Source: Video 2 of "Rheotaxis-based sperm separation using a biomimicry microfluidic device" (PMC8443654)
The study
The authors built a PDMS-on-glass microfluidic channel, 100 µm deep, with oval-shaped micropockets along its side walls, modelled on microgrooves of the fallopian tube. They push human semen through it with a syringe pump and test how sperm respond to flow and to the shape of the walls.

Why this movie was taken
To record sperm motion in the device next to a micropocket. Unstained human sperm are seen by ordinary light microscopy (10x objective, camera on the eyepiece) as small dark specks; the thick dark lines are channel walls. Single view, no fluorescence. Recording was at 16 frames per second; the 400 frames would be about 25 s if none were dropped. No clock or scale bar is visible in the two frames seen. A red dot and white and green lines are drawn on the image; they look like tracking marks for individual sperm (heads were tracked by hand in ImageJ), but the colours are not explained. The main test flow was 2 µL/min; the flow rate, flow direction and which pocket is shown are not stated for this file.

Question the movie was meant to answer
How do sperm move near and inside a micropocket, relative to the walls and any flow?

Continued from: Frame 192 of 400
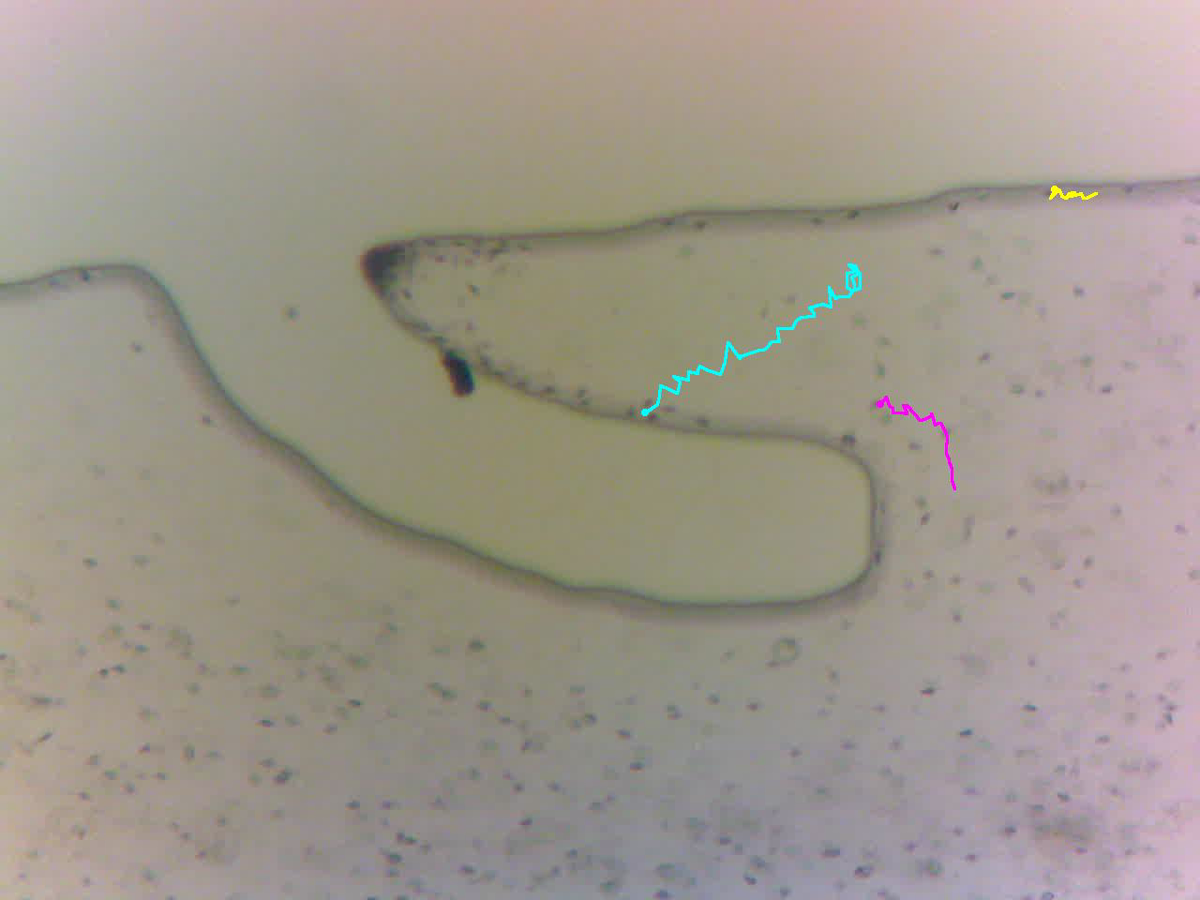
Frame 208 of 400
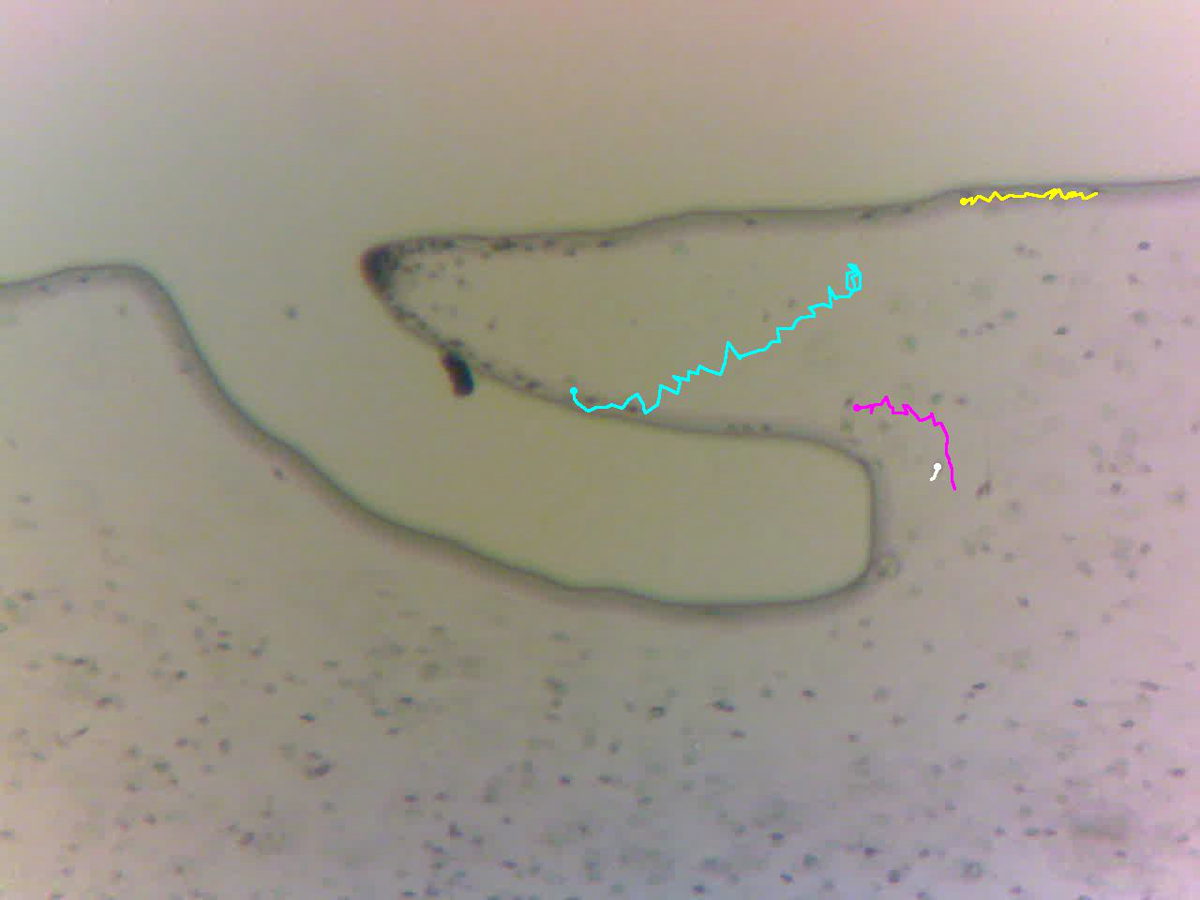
The fourth sperm passes the test set last time: after meeting the finger's inner wall, it turns tipward and follows it. It first swings briefly off the wall, advances close beside it, then lifts away again at the end of this 1 s, so guidance is real but loose. The sixth sperm speeds up and now runs along the outer wall, covering slightly more ground than the fourth, so its earlier slow progress was not a fixed trait; flagellar thrust probably varies over time. The fifth advances only about a third as far through open fluid.

The main stream is surging: heads across the main channel drift at least one and a half times as fast as just before. The wall followers still advance the opposite way, which supports flagellar thrust in sheltered fluid. The round body curves around the finger's end toward the mouth at a nearly steady, fast pace. Because it probably cannot swim, it suggests that flow spreads into the mouth and can deliver cells there. My earlier use of the fifth sperm's turn as evidence for swimming is therefore weaker. A seventh sperm has just been marked off the finger's end.

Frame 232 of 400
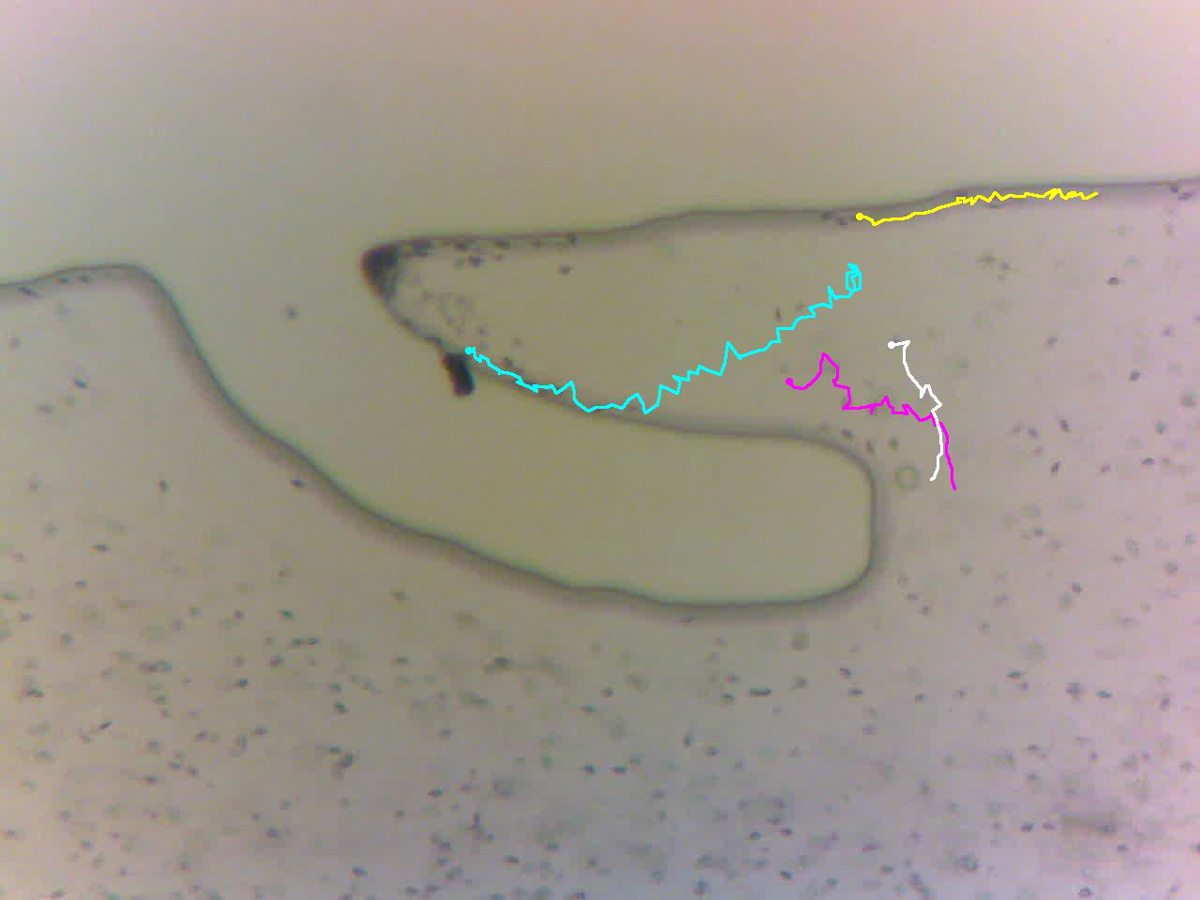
Both pocket walls are now guiding sperm toward the blind tip at nearly equal pace, while the stream outside falls away. Over 1.5 s the fourth sperm, which had lifted off the finger's wall, rejoins it and follows its curve to the edge of the narrow, crowded approach. The sixth pauses where the outer wall bends into the pocket, then runs smoothly just inside it. The fourth keeps its earlier pace although the main stream drops to about half, so the inner pocket is probably sheltered and its own flagellum sets that pace.

At the mouth, the round body slows to about a third of its starting pace. Heads throughout the main channel slow at the same time, so a dip in pumping explains this better than the stream spreading. The seventh sperm sweeps inward during the last of the surge and slows with it, so fluid probably helped carry it; it then speeds up in the slack stream, which points to its own thrust. The fifth drifts away from the finger, then turns back tipward, probably actively.

Traffic also runs outward: one unmarked head leaves the crowd on the outer wall and moves away from the tip into open fluid.

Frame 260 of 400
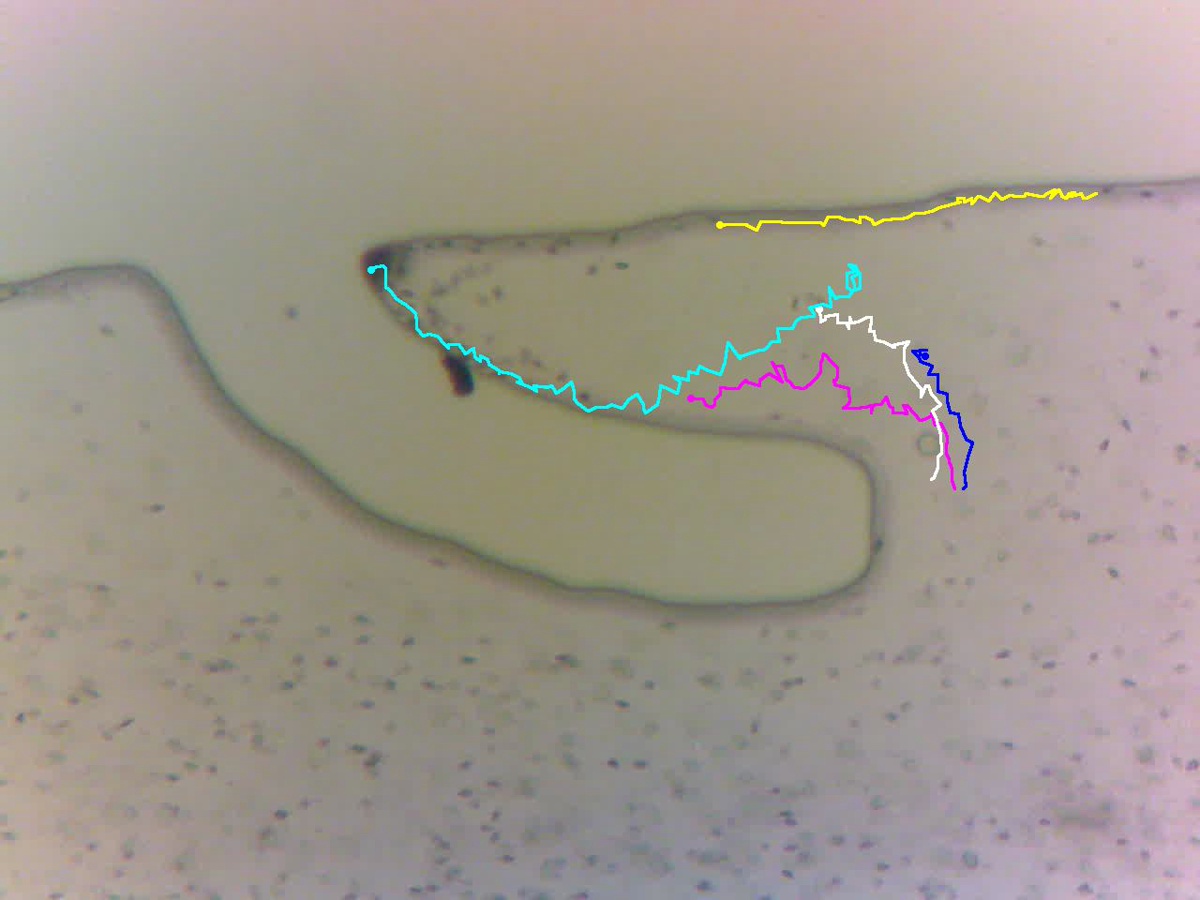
The blind tip draws in a third marked track: the fourth cell follows the finger's wall through the narrow approach and into the packed heads at the apex over about 1.75 s. It has only just arrived, so retention remains untested. The sixth follows the opposite wall at a steady pace after a slow start and covers a similar distance, probably by sustained flagellar thrust. The fifth also advances tipward and angles toward the finger, without touching it.

At the mouth, a newly marked eighth sperm sweeps inward beside the earlier routes of the fifth and seventh, then slows progressively and ends in small reversals. The main stream stays slack throughout, and the round body creeps inward only about a quarter as far as the eighth, so the eighth's inward run is best explained by its own swimming, unless it rides faster fluid at another depth. Its stall comes without a matching change in the stream, so weaker thrust or a change of heading is likelier than loss of a current. The seventh's turn tipward, away from that shared path, also points to self-propulsion.

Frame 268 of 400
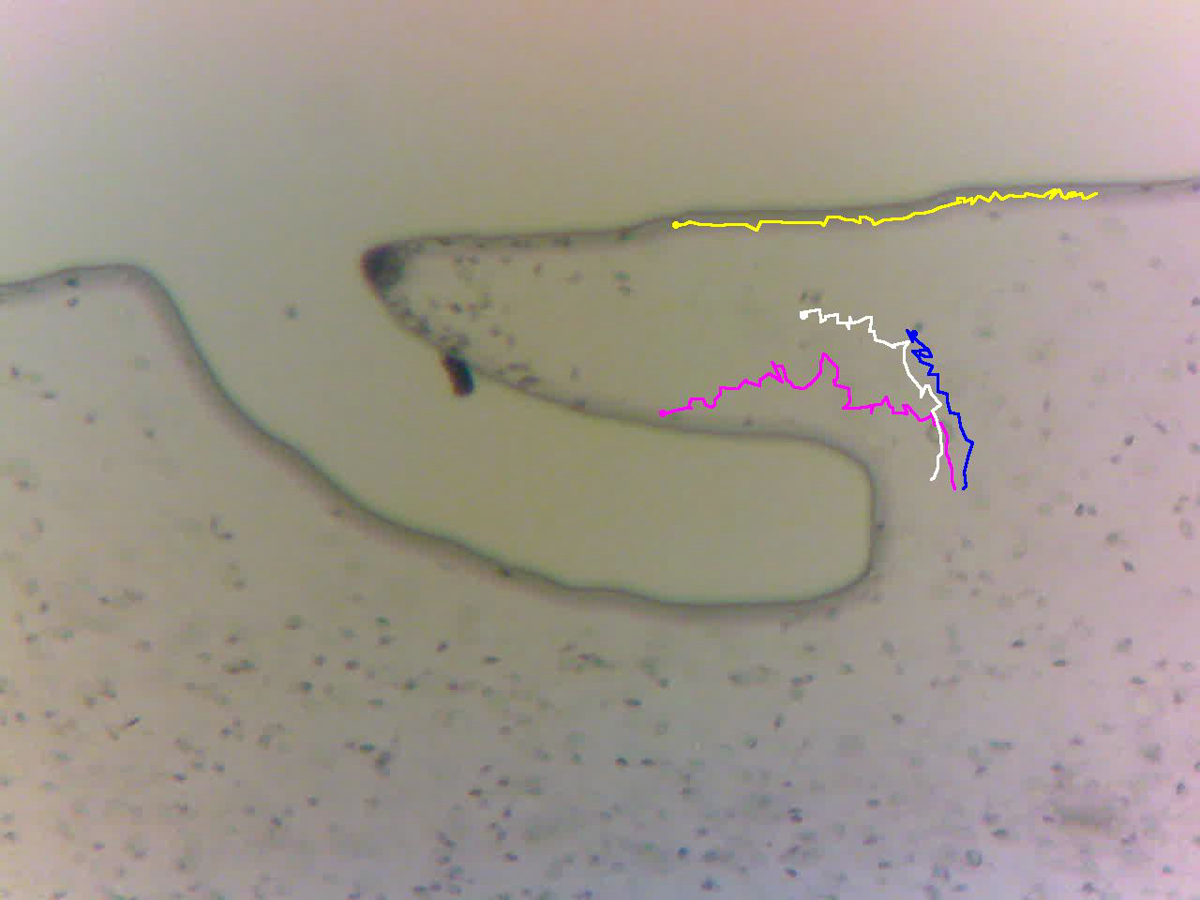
The fifth sperm is nearing capture by the finger's inner wall. During this half-second it first edges toward the wall with almost no tipward progress, then surges obliquely tipward and ends just short of contact. The seventh and eighth, farther toward the mouth, do the reverse: both move briefly early on, then nearly stop. Their shared step could come from fluid or the timing of hand tracking, but the fifth's later surge, while they hold still, favours its own flagellar thrust. The sixth again makes the largest advance, running fairly steadily along the outer wall, so its motility is probably sustained.

With the fourth cell's track gone, many unmarked heads are visible lining the finger's wall just before the packed apex. The collection zone therefore extends back from the tip, perhaps as a queue of wall-guided arrivals, though some may be stuck or dead. Because its track ended so soon after arrival, the fourth cell's retention remains untested.

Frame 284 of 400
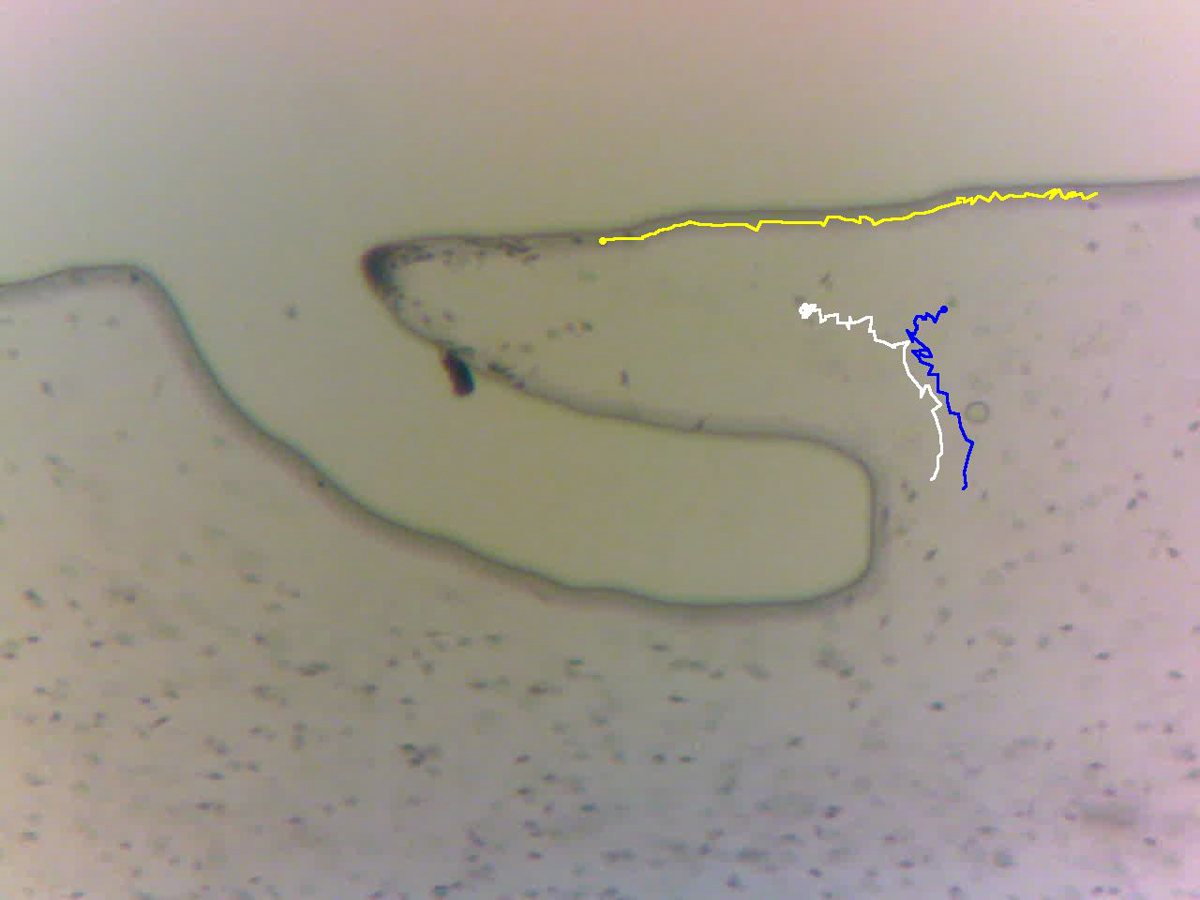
The pocket's mouth now separates cells moved by fluid from cells guided by walls. Over 1 s the main stream picks up again: heads across the main channel roughly double their drift. The eighth sperm reverses from its inward course and moves back out with that drift, and the round body, just inside the mouth, shifts the same way by a similar distance. A renewed pulse of the pump is therefore probably carrying this weak or stalled swimmer, though an active turn remains possible.

Deeper inside, the seventh only jitters in place through the pulse, which fits sheltered fluid and little progressive swimming, though it could be stuck. The sixth goes against the outer drift: it follows the outer wall around a slight bend, slows midway, then surges toward heads lining the approach to the tip, best explained by flagellar thrust. The fifth skims tipward close to the finger's wall until its track ends, so lasting capture is unproven.

The crowd near the apex also loses cells: one unmarked head swims out of the approach and away from the tip through open fluid. That collection is therefore neither simply stuck nor wholly trapped.

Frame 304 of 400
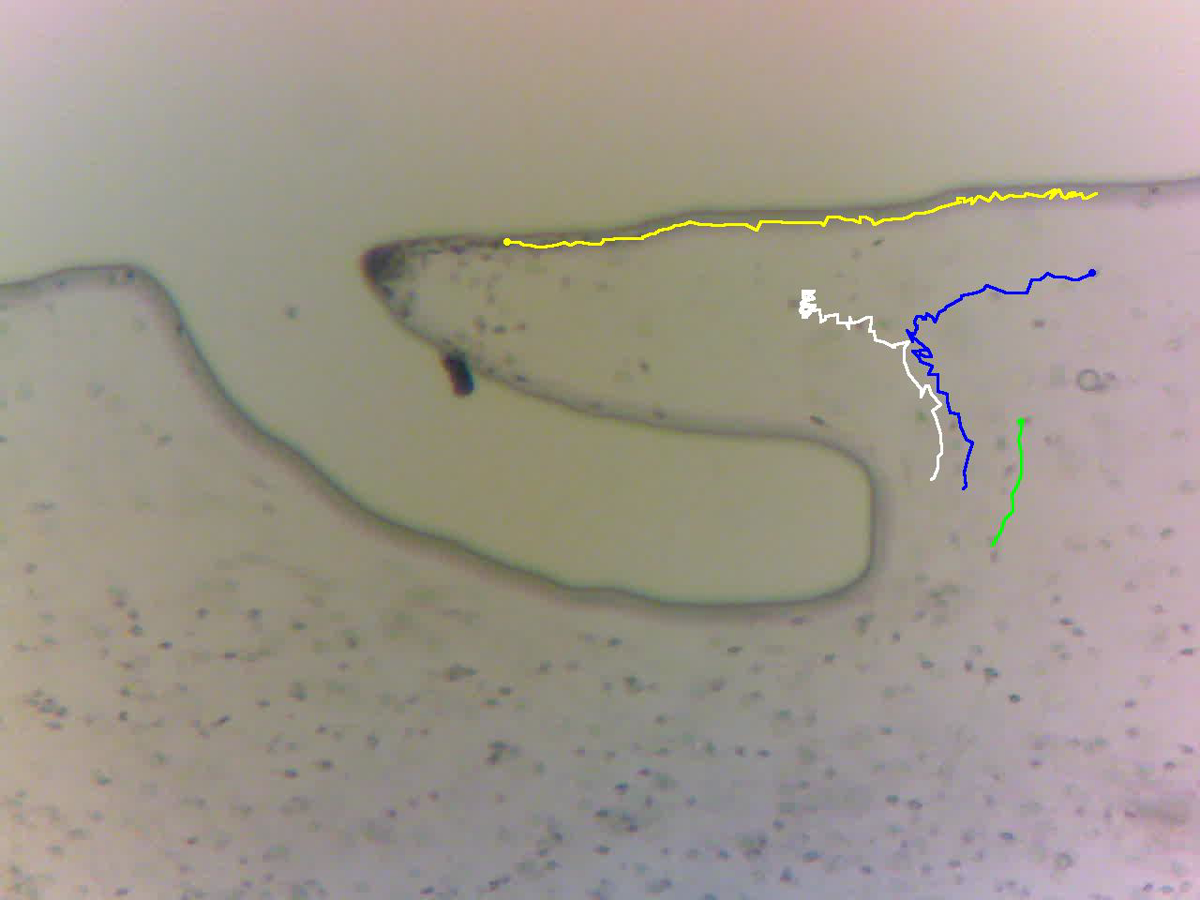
The mouth now separates drifting from swimming more clearly. Over about 1.25 s the main stream keeps surging, and the eighth sperm and the round body travel nearly parallel, downstream and slightly toward the outer wall, which supports carriage of the eighth by fluid. It goes about a third farther, so faster fluid at its depth or some thrust of its own may contribute. Their shared slant suggests that the stream spreads across the mouth as it passes.

A newly marked ninth sperm runs inward past the finger's free end at a fairly steady pace, moving mostly across this drift while unmarked cells nearby shift downstream. That favours flagellar thrust, though flow differing with depth could assist.

Deeper in, the seventh only jitters even in this surge, consistent with sheltered fluid or sticking. The sixth keeps to the outer wall at about its earlier pace while the stream outside is strong, then slows as it joins heads lining the approach; it has not reached the apex.

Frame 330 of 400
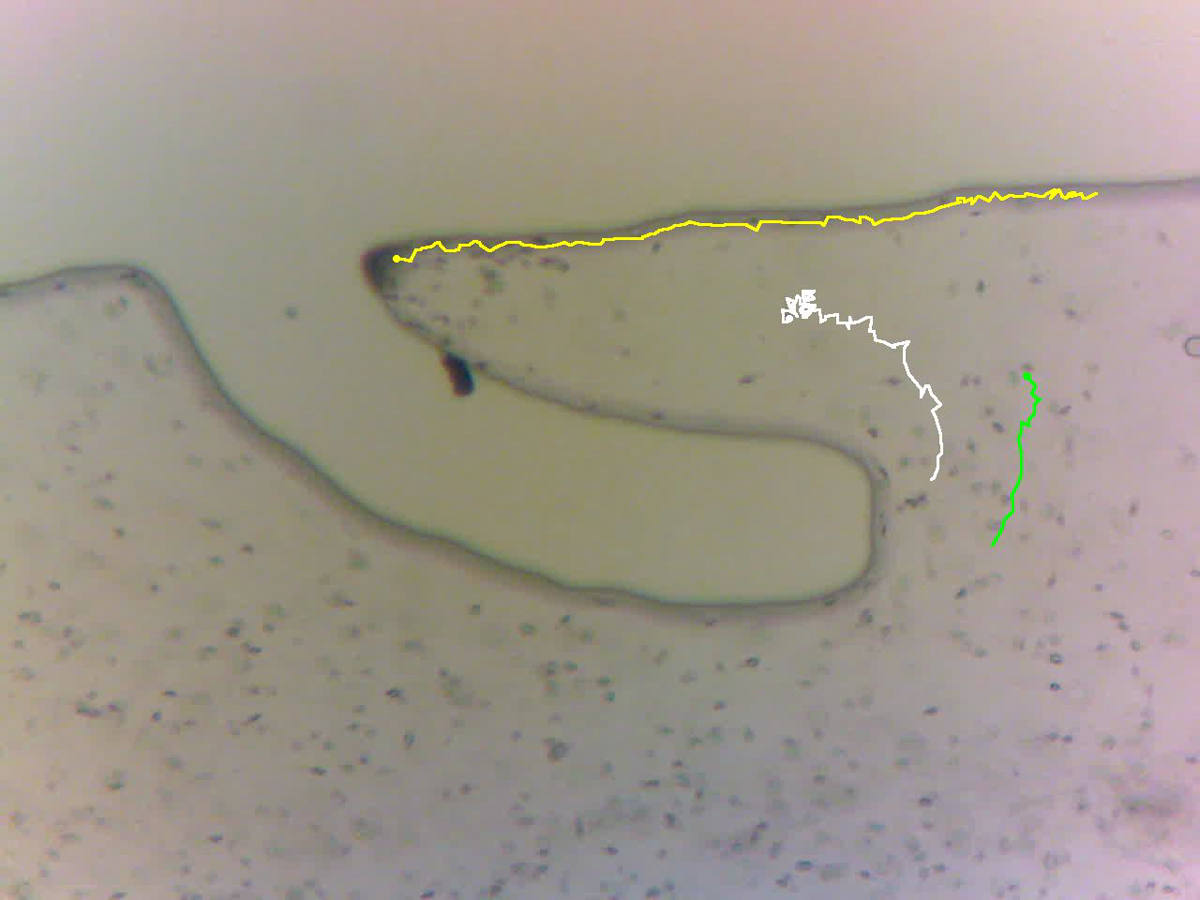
The sixth sperm's track runs along the outer wall, through the lined-up heads, into the packed apex over about 1.6 s. Either wall can therefore lead cells to the dead end, but the timing is insecure: in that crowd a second hand-trace of the same recording leaves this cell still in the approach. It advances more slowly than before, probably because other cells obstruct it, though weaker flagellar thrust is possible. Retention remains untested.

At the mouth the stream first carries cells away, then slackens. The eighth sperm moves downstream with the round body, going somewhat farther, until its track ends near the edge of view. The body then slows as heads across the main channel slow too, so a dip in pumping is the likely cause. The ninth edges inward with almost no net downstream displacement, which favours swimming, although it now advances far less than during its first run.

The seventh's tight loops shift slightly tipward, making firm sticking less likely. The loops themselves may be partly hand-tracking error. Unmarked heads gather near the finger's free end, though sharper focus may exaggerate this.

